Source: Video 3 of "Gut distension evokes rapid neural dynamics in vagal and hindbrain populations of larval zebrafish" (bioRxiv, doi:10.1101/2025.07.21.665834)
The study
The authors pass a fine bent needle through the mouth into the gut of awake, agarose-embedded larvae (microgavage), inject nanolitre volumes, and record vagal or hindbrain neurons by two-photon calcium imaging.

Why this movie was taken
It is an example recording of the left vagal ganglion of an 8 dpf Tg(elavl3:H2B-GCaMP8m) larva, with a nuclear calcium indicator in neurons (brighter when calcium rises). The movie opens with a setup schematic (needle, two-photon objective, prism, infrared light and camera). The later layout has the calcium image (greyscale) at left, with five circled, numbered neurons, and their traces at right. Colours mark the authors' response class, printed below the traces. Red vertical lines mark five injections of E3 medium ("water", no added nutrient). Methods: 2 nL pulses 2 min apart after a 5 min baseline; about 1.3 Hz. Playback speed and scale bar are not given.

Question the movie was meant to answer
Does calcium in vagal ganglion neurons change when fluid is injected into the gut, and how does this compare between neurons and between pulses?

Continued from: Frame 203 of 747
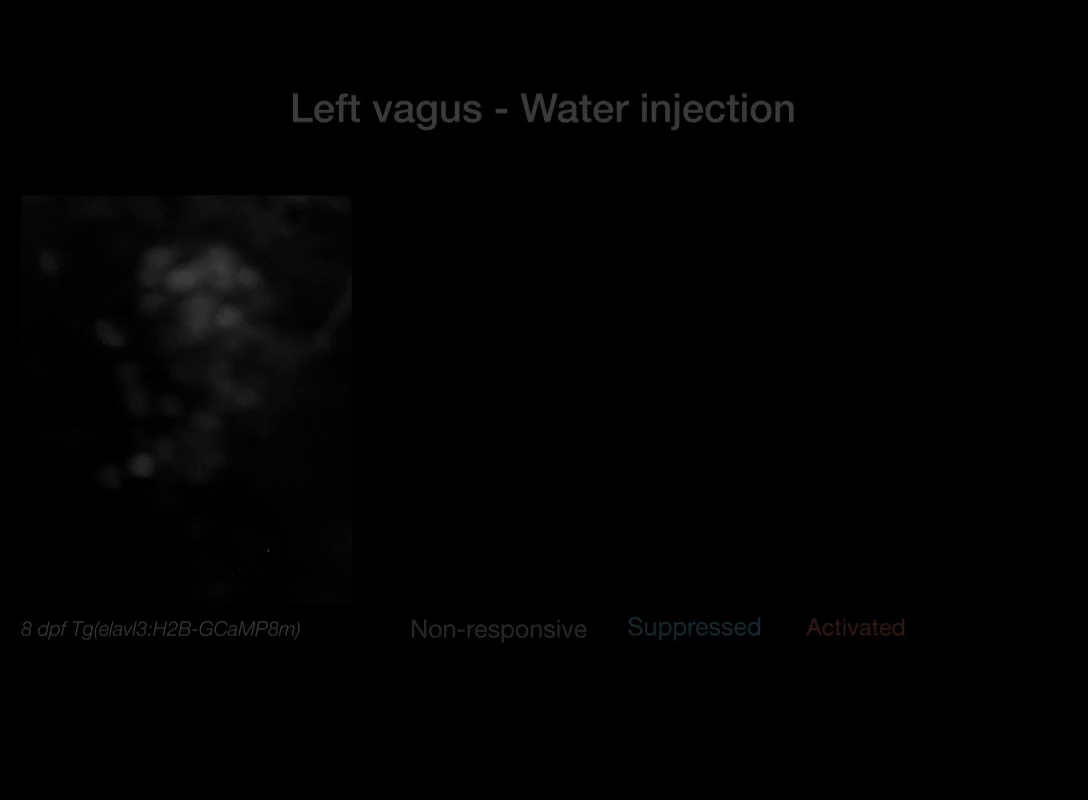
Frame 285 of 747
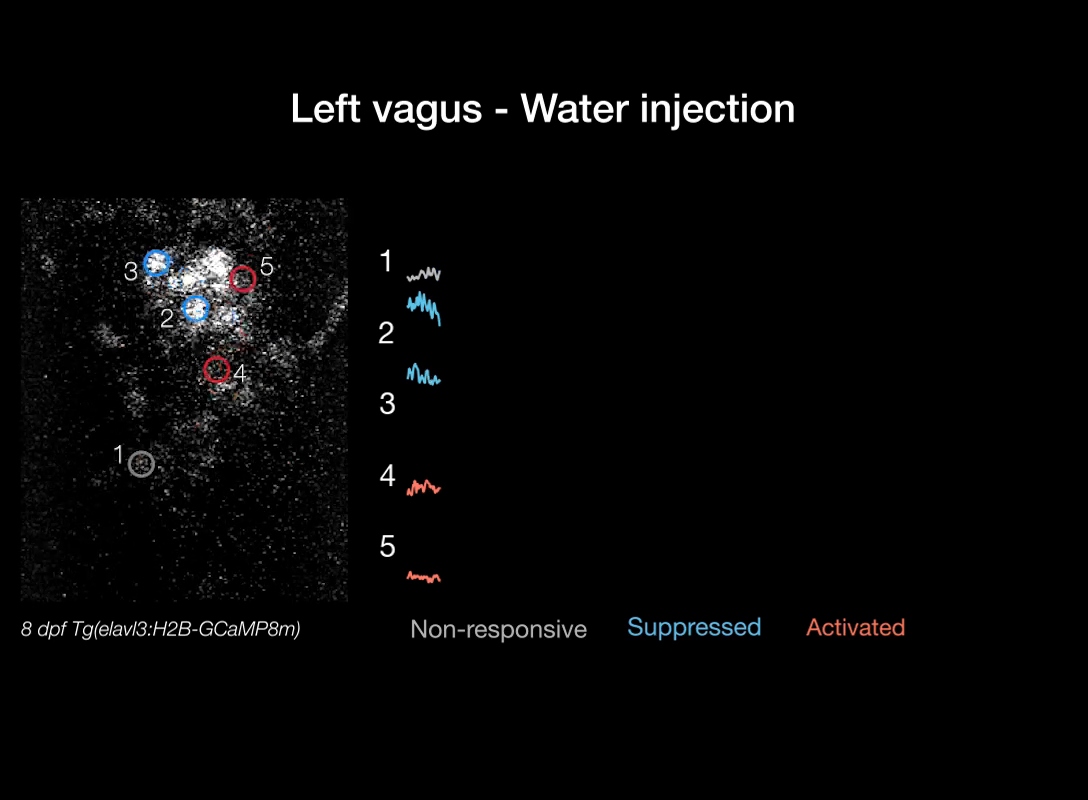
The vagal neurons are now in their resting period, with no injection line drawn yet, so what their traces show is ongoing activity plus noise rather than a response to E3. Neurons 2 and 3, which the authors class as suppressed, already have bright nuclei and jittery traces, and neuron 2 sags toward the end. Neurons 4 and 5, classed as activated, are dim, with 5 nearly flat. This fits the earlier idea that only a neuron with calcium at rest can show suppression, perhaps because its ending is already driven by gut tone or the needle, though reporter expression could also set brightness. Neuron 2's sag precedes any pulse, so a later fall must exceed this drift to count.

Suppressed neurons 2 and 3 share the dense group with activated neuron 5, so the classes are not spatially separate here. The image turns grainy because single scans probably replace an averaged picture, not because the neurons changed.

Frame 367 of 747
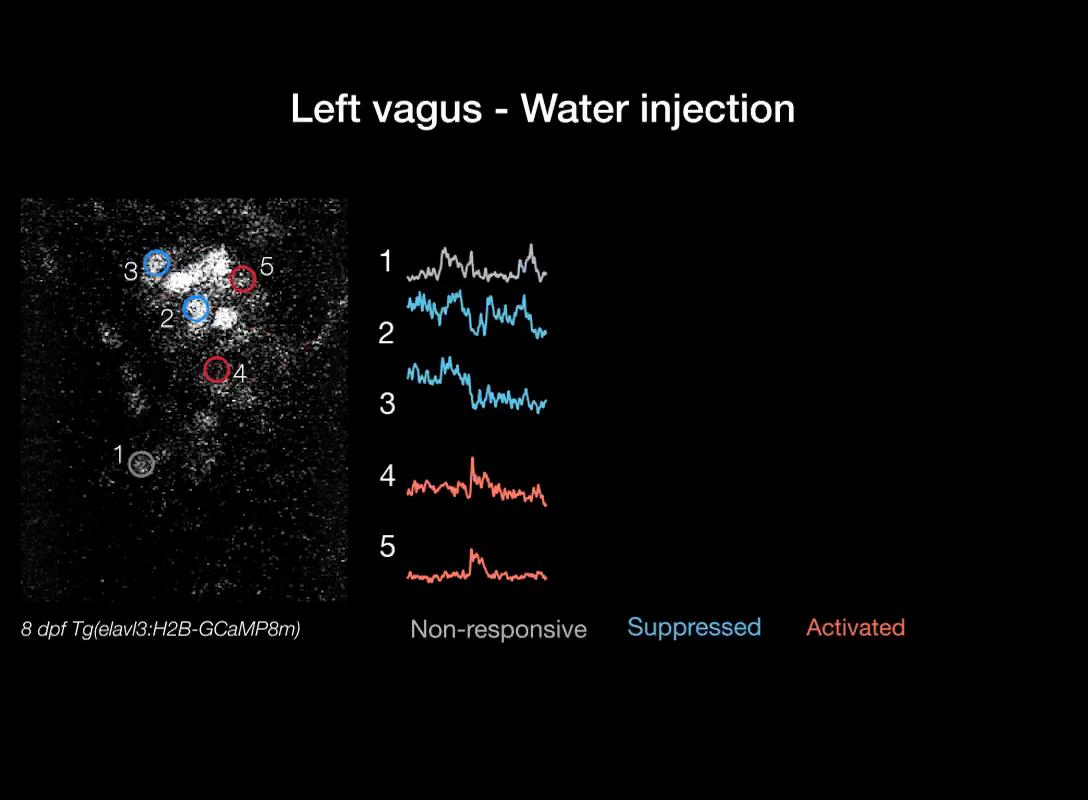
Part of the ganglion changes together, in opposite directions, although no injection line has appeared yet. Neurons 4 and 5 jump abruptly and then decay more slowly, 5 back to its flat baseline, as expected of a brief burst read through nuclear calcium. Neurons 2 and 3 ease slightly over roughly the preceding 15 s and drop sharply at the jump; 2 recovers before dipping again, whereas 3 stays low. Neuron 2's earlier sag also reversed, so it was a fluctuation rather than steady drift.

Unless its line is added later, this is not an E3 response. Unlabelled nuclei brighten at the same moment, one beside neuron 2, which stays bright, and others between 3 and 5. A shared event such as a gut contraction, struggle or needle shift probably excited a set of endings and reduced drive to others. The nuclei hardly move sideways, so lateral displacement is an unlikely cause, though a small focal shift remains possible. Neuron 1 spikes briefly at the event, but also rises before and long after, suggesting largely independent activity. Pulse responses must stand out from such events.

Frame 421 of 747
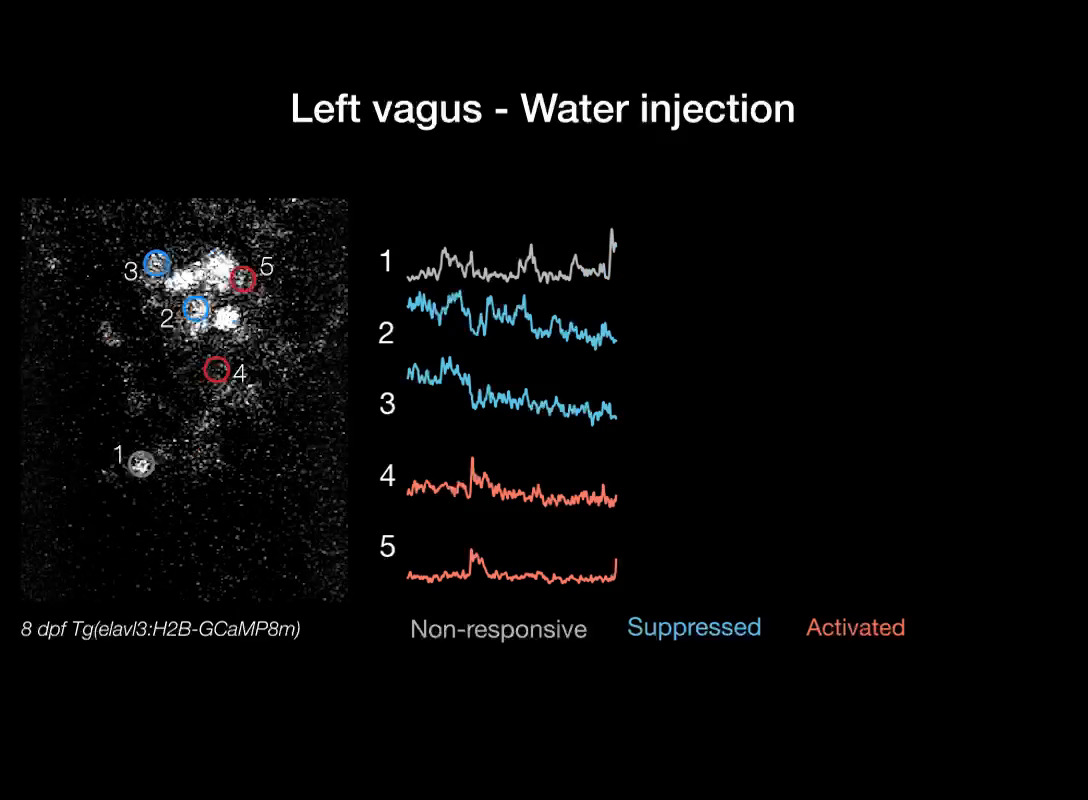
Neuron 5 has just begun a steep calcium rise after a long flat stretch, probably because its ending was suddenly excited. No injection line is drawn yet, so this could be the first E3 pulse or another spontaneous event like the earlier one, which still has no line and now looks less likely to be a marked injection. Neurons 1 to 4 share a small, brief rise nearly 20 s earlier, without a matching rise in 5. A slight focal change or a weak common input, for example from needle handling, could cause that.

Neuron 1, classed as non-responsive, is clearly not silent: after a smaller transient, it produces its largest burst so far and its nucleus brightens. That burst starts several seconds before neuron 5 turns upward, so its cause may be separate, and "non-responsive" probably means activity not locked to the pulses.

Neurons 2 and 3 keep sinking gradually, and 4 also rests below its starting level, while 1 and 5 hold their baselines. Waning drive, bleaching or focal drift could explain this; suppression by E3 would need a sharper, pulse-timed fall.

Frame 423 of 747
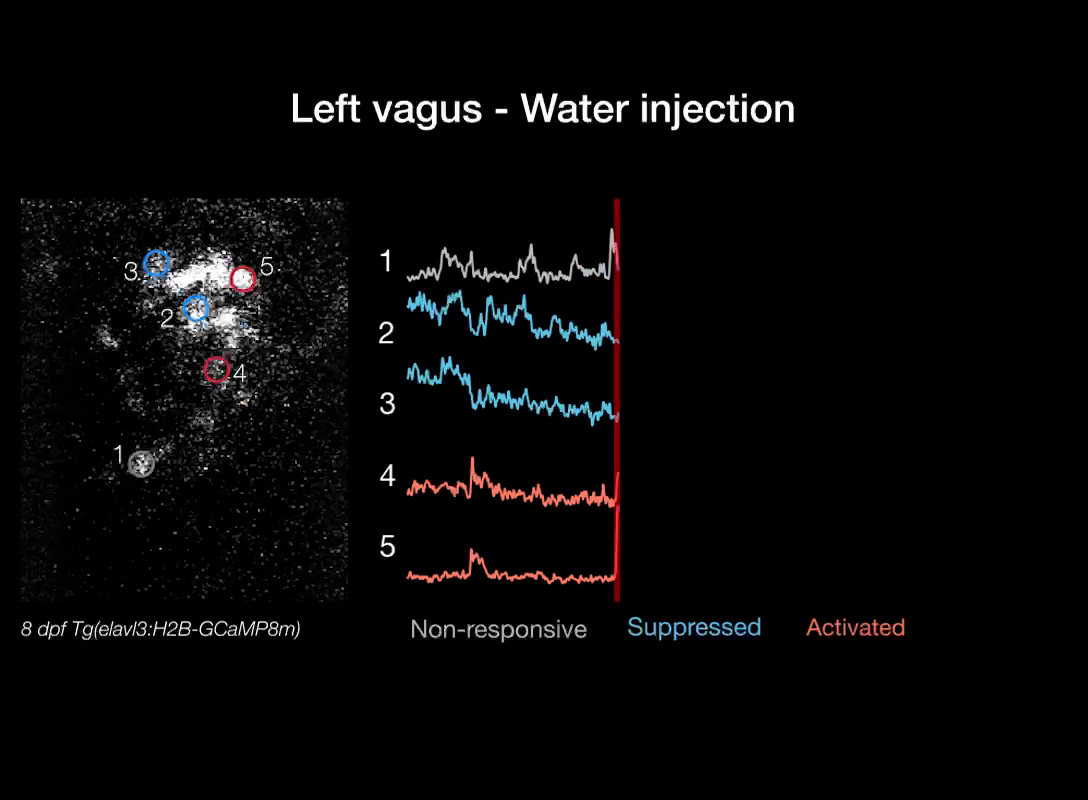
The first E3 pulse is now marked, and it excites part of the ganglion. Neuron 5 shoots to about two and a half times the height of its earlier spontaneous event and its dim nucleus turns bright, while neuron 4 starts a smaller rise. The upturn in 5 noted just before therefore belongs to this injection. Such a fast onset, within a few scans, is most easily explained by mechanical drive, with fluid suddenly stretching the gut wall near the endings, although rapid osmotic sensing or needle pressure remains possible. Both neurons also fired together in the unmarked event, so they may share a mechanical sensitivity.

The circled cells are not the only responders: an unlabelled nucleus lying between 4 and 5 more than doubles in brightness. Neuron 1 peaked before the line and is already falling, which supports a separate cause. Neurons 2 and 3 stay near their already lowered levels, with no sharp drop yet. The bright unlabelled nucleus beside neuron 2 looks slightly dimmer, which in one step could still be noise. The nuclei keep their places, so a sideways shift of the tissue does not explain these changes.

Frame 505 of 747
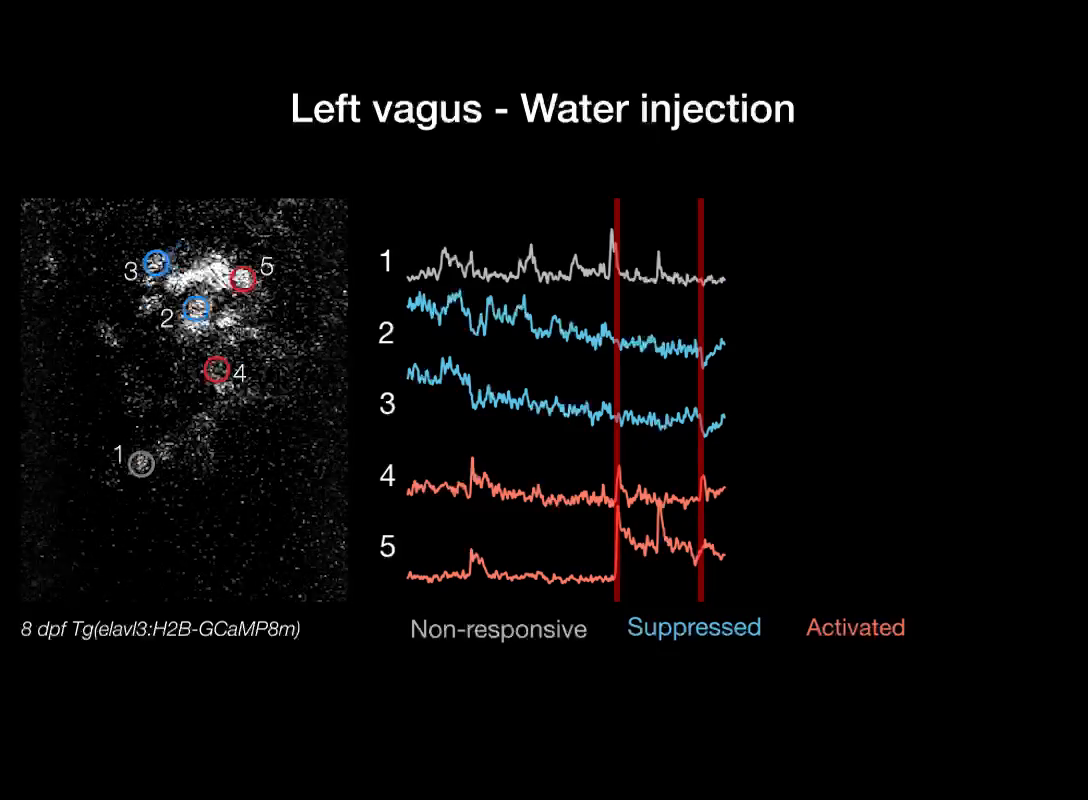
The second E3 pulse now drives the ganglion both ways. Neurons 2 and 3, which showed no sharp drop at the first pulse, fall abruptly as neuron 4 rises, then recover over roughly half a minute. This is the pulse-timed suppression missing until now, probably from endings that briefly lose tonic drive. Neuron 1 stays flat and the nuclei keep their places, which argues against a whole-field shift. Suppression was not wholly absent at the first pulse: the unlabelled nucleus beside neuron 2, bright since the unmarked event, lost about a quarter of its signal within some 15 s of it and stayed dim.

Neuron 4 responds to both pulses with short, similar transients, as a sensor of sudden stretch might. Neuron 5 instead decayed from the first pulse to a raised plateau, consistent with lingering distension or slow calcium clearance, and fired a large spike together with neuron 1 about a minute after that pulse. At the second pulse 5 shows only a modest rise that starts several seconds before the line, so it is not clearly a response. Because 5 could still spike between pulses, indicator saturation is unlikely to be the reason; adaptation or a relaxed gut wall could be.

The 2 min pulse spacing puts the first line at about 5 min, so the earlier unmarked event fell within the baseline and was not an injection.

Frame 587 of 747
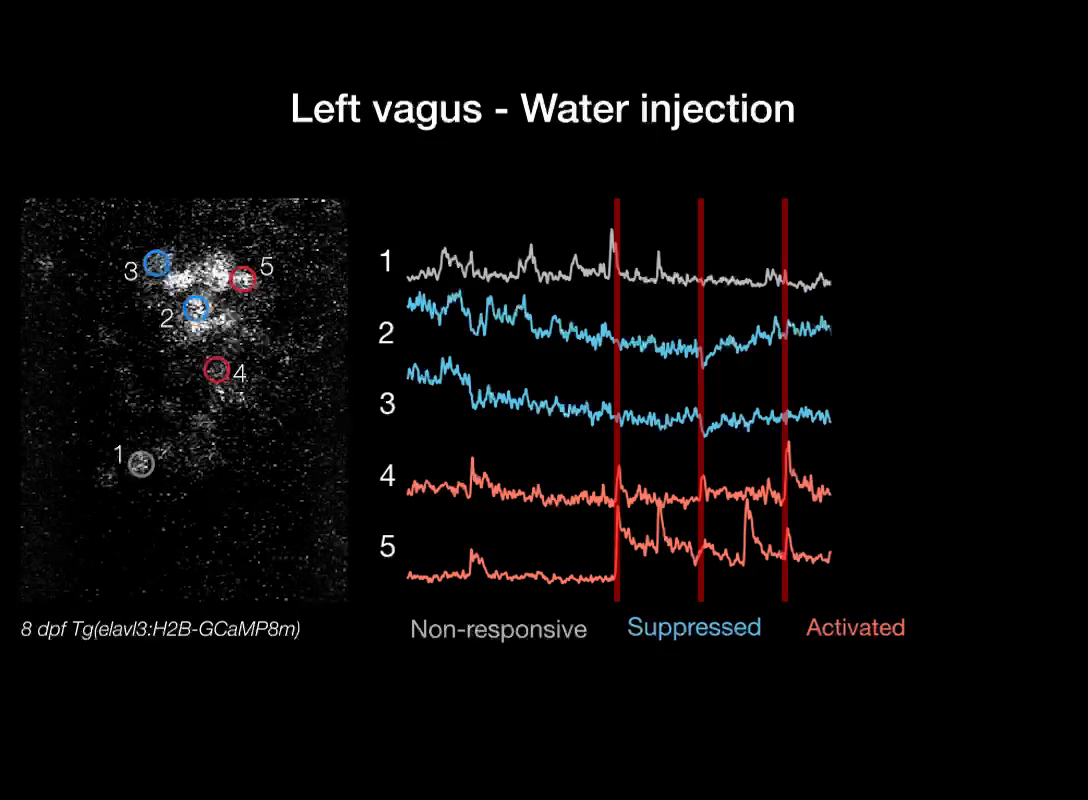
The third E3 pulse excites neurons 4 and 5 but leaves the suppressed pair without a clear drop. Neuron 4 gives its largest response yet and settles over tens of seconds, so its responses are no longer similar. Mounting gut stretch could explain this, but the second response was the smallest, so pulse-to-pulse differences in delivery or gut tone are equally plausible. Neuron 5 gives a brief, clearly pulse-timed transient, about a third of its first, and its plateau has sunk toward, but not reached, baseline, as if lingering distension were easing. An unlabelled nucleus near 5 jumps too and stays bright for at least 20 s, so each pulse seems to recruit a somewhat different set of neurons.

Between pulses, neuron 5 fired another large spike, again about a minute after an injection but this time without neuron 1. Most of the unlabelled nuclei that had brightened in the baseline event, including the one beside neuron 2, brighten again with it, although neuron 4 does not join. The same gut or body event, such as a contraction, probably recurred, and since it first happened before any injection it need not depend on the fluid.

Neuron 2 climbed well above its level before the second pulse, so bleaching alone cannot explain its earlier decline; neuron 3 merely recovered. Among the circled neurons, suppression has been sharp at only one of three pulses, and so looks less reliable than activation.

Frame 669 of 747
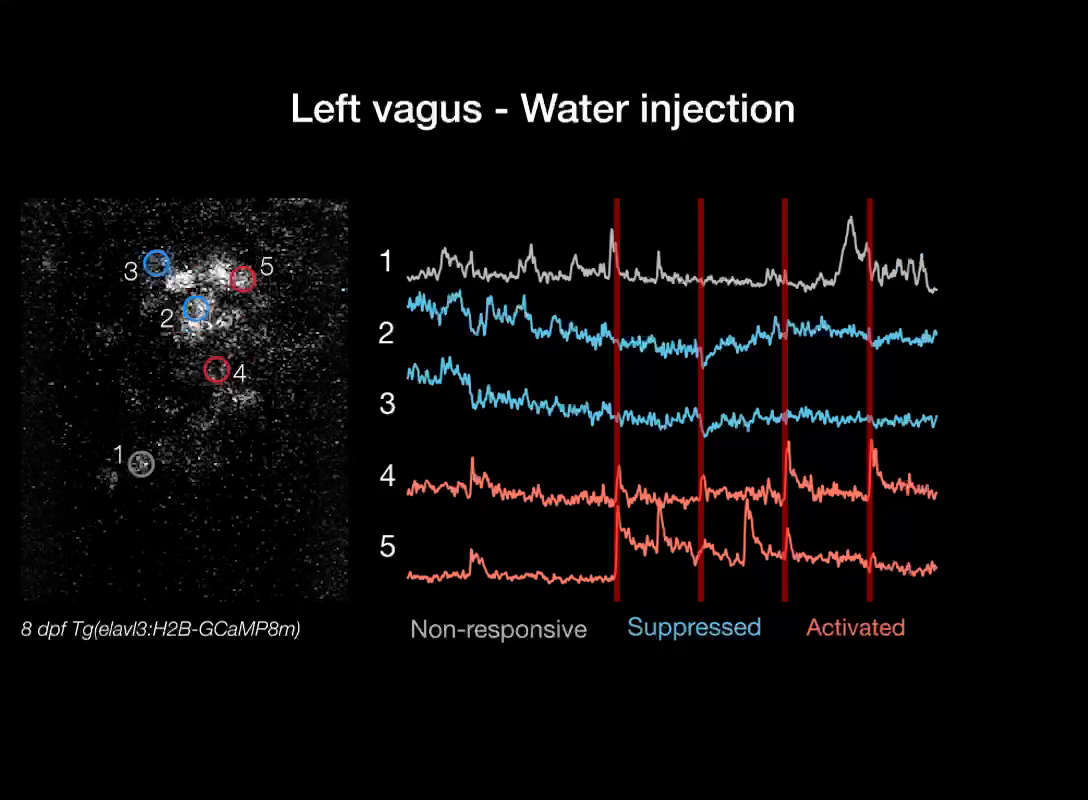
The fourth E3 pulse splits the two activated neurons. Neuron 4 fires about as strongly as at the third pulse and decays over tens of seconds, whereas neuron 5 barely stirs and keeps sinking toward its pre-injection level. Because neuron 4 responded fully, a failed injection cannot explain neuron 5's silence. Its ending has probably adapted, or its stretch of gut wall no longer tenses when fluid arrives. Neuron 4's response has not clearly grown beyond the third, so steadily mounting stretch gains no support.

Neuron 5 fired no large spike between these pulses, which weakens the idea that each injection triggers one about a minute later. Neuron 1 instead built its largest rise over roughly 25 s, peaking well before the line, so injection did not cause it. After a partial decline it was rebounding when the pulse came, and its calcium then dropped within several seconds to near baseline. That could be a pulse-timed loss of drive, visible only because the cell was active, but its unprompted falls can be just as steep. Small fluctuations followed.

Neuron 2 steps down slightly at the pulse and partly recovers, while neuron 3 hardly changes, so suppression remains inconsistent.

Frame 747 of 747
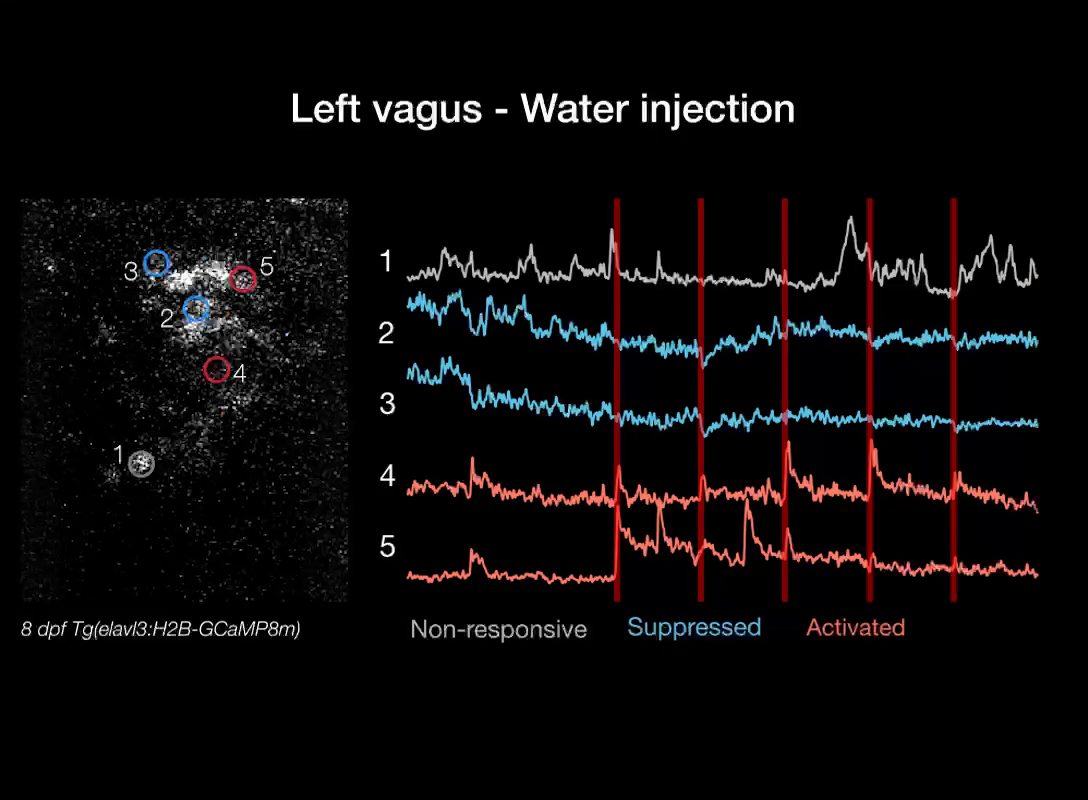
The fifth E3 pulse excites neuron 4 only weakly, roughly as at the second, and its calcium later sinks below its pre-pulse level. Its sequence of small, small, large, large, small fits neither mounting stretch nor steady adaptation. The injection did not simply fail: the unlabelled nucleus between 4 and 5 that flashed at the first pulse flashes again at least as strongly. Fluid reaching a different part of the gut, or changing gut tone, could therefore explain 4's weak response as well as a smaller dose could. Neuron 5 again barely stirs, so its strong first response has faded almost completely, as expected if its ending adapted.

Neurons 2 and 3 dip slightly at the pulse and both recover most of the way. Both therefore show some pulse-timed suppression, but it is small except at the second pulse.

Neuron 1 starts climbing a few seconds after the pulse, peaks nearly a minute later and fires further transients. Delayed gut movement could drive this, but its similar bursts before other injections favour coincidence. Across five pulses, gut fluid evokes cell-specific, changing responses, whose mechanical or osmotic origin remains unresolved.

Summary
Vagal sensory neurons carry signals from the viscera to the hindbrain, and nuclear GCaMP8m reports their firing slowly and indirectly. Times below come from the stated protocol (first pulse at 5 min, then every 2 min). Before any injection, the ganglion was already active: neuron 1 fired irregular transients, and at about 1.5 min neurons 4 and 5 and several unlabelled nuclei rose as 2 and 3 fell.

At 5 min the first E3 pulse drove a large rise in neuron 5 and a smaller one in 4, while an unlabelled neuron beside 2 lost calcium and stayed dim until about 8 min. Neuron 5 stayed raised and spiked again near 6 and 8 min. At 7 min neurons 2 and 3 dropped sharply, then recovered. Neuron 4 responded most strongly at 9 and 11 min and weakly at 13 min, while neuron 5 gave a brief transient at 9 min and almost nothing later. Neuron 1 burst without consistent pulse timing. Fluid probably stretches the gut wall and excites some endings while reducing drive to others, but the movie does not establish the mechanism.

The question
Partly answered. Calcium in some vagal neurons changes at the injections. Neuron 4 rises at all five, variably; neuron 5 responds hugely at the first (frame 423), clearly but about a third as much at the third, and barely at the last two. Its small rise at the second starts several seconds before the line, so it is doubtful. Neurons 2 and 3 dip clearly at the second pulse (frame 505), with little or inconsistent change at the others. Neuron 1 is active but not clearly pulse-locked. Unlabelled nuclei respond too, different ones at different pulses. Frame 747 shows all five pulses together.

The movie cannot say whether stretch, osmolarity or needle pressure is the cause, because it shows no sham injection or gut filling. Five selected neurons in one ganglion do not reveal how common each class is, and the traces lack a scale. Many nuclei also dim slowly through the recording, so gradual declines, unlike pulse-timed ones, may be bleaching or focal drift.

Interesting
1. Neurons 4 and 5 rose and 2 and 3 fell at about 1.5 min, before any injection, in the same directions as their pulse responses. Many of the unlabelled nuclei that rose with them rose again at about 8 min, between pulses, with neuron 5 but without 4. Spontaneous gut contraction may engage a recurring set of endings. The nuclei barely moved sideways, but a focal shift is not excluded. The events are clear, their cause uncertain. Test: simultaneous infrared gut imaging with focus tracking, and blocked motility.

2. Neurons 4 and 5 diverge across pulses: at 11 min, 4 fires strongly while 5 barely responds. An unlabelled neuron between them flashes at the first and fifth pulses only. This could mean different adaptation, or endings in different gut regions reached by different pulses. I am fairly confident of the divergence, less of its meaning. Test: longer intervals to look for recovery, isotonic fluid, and tracing of single neurons to the gut.

3. Neuron 5 spiked about a minute after each of the first two pulses, but not later. Fluid moving along the gut could re-excite it, yet the two spikes differ: the first came with neuron 1, the second with the group active in the baseline event, which needed no injection. A fixed delayed response to each pulse is therefore weakly supported. Test: track labelled fluid while imaging, over many larvae.

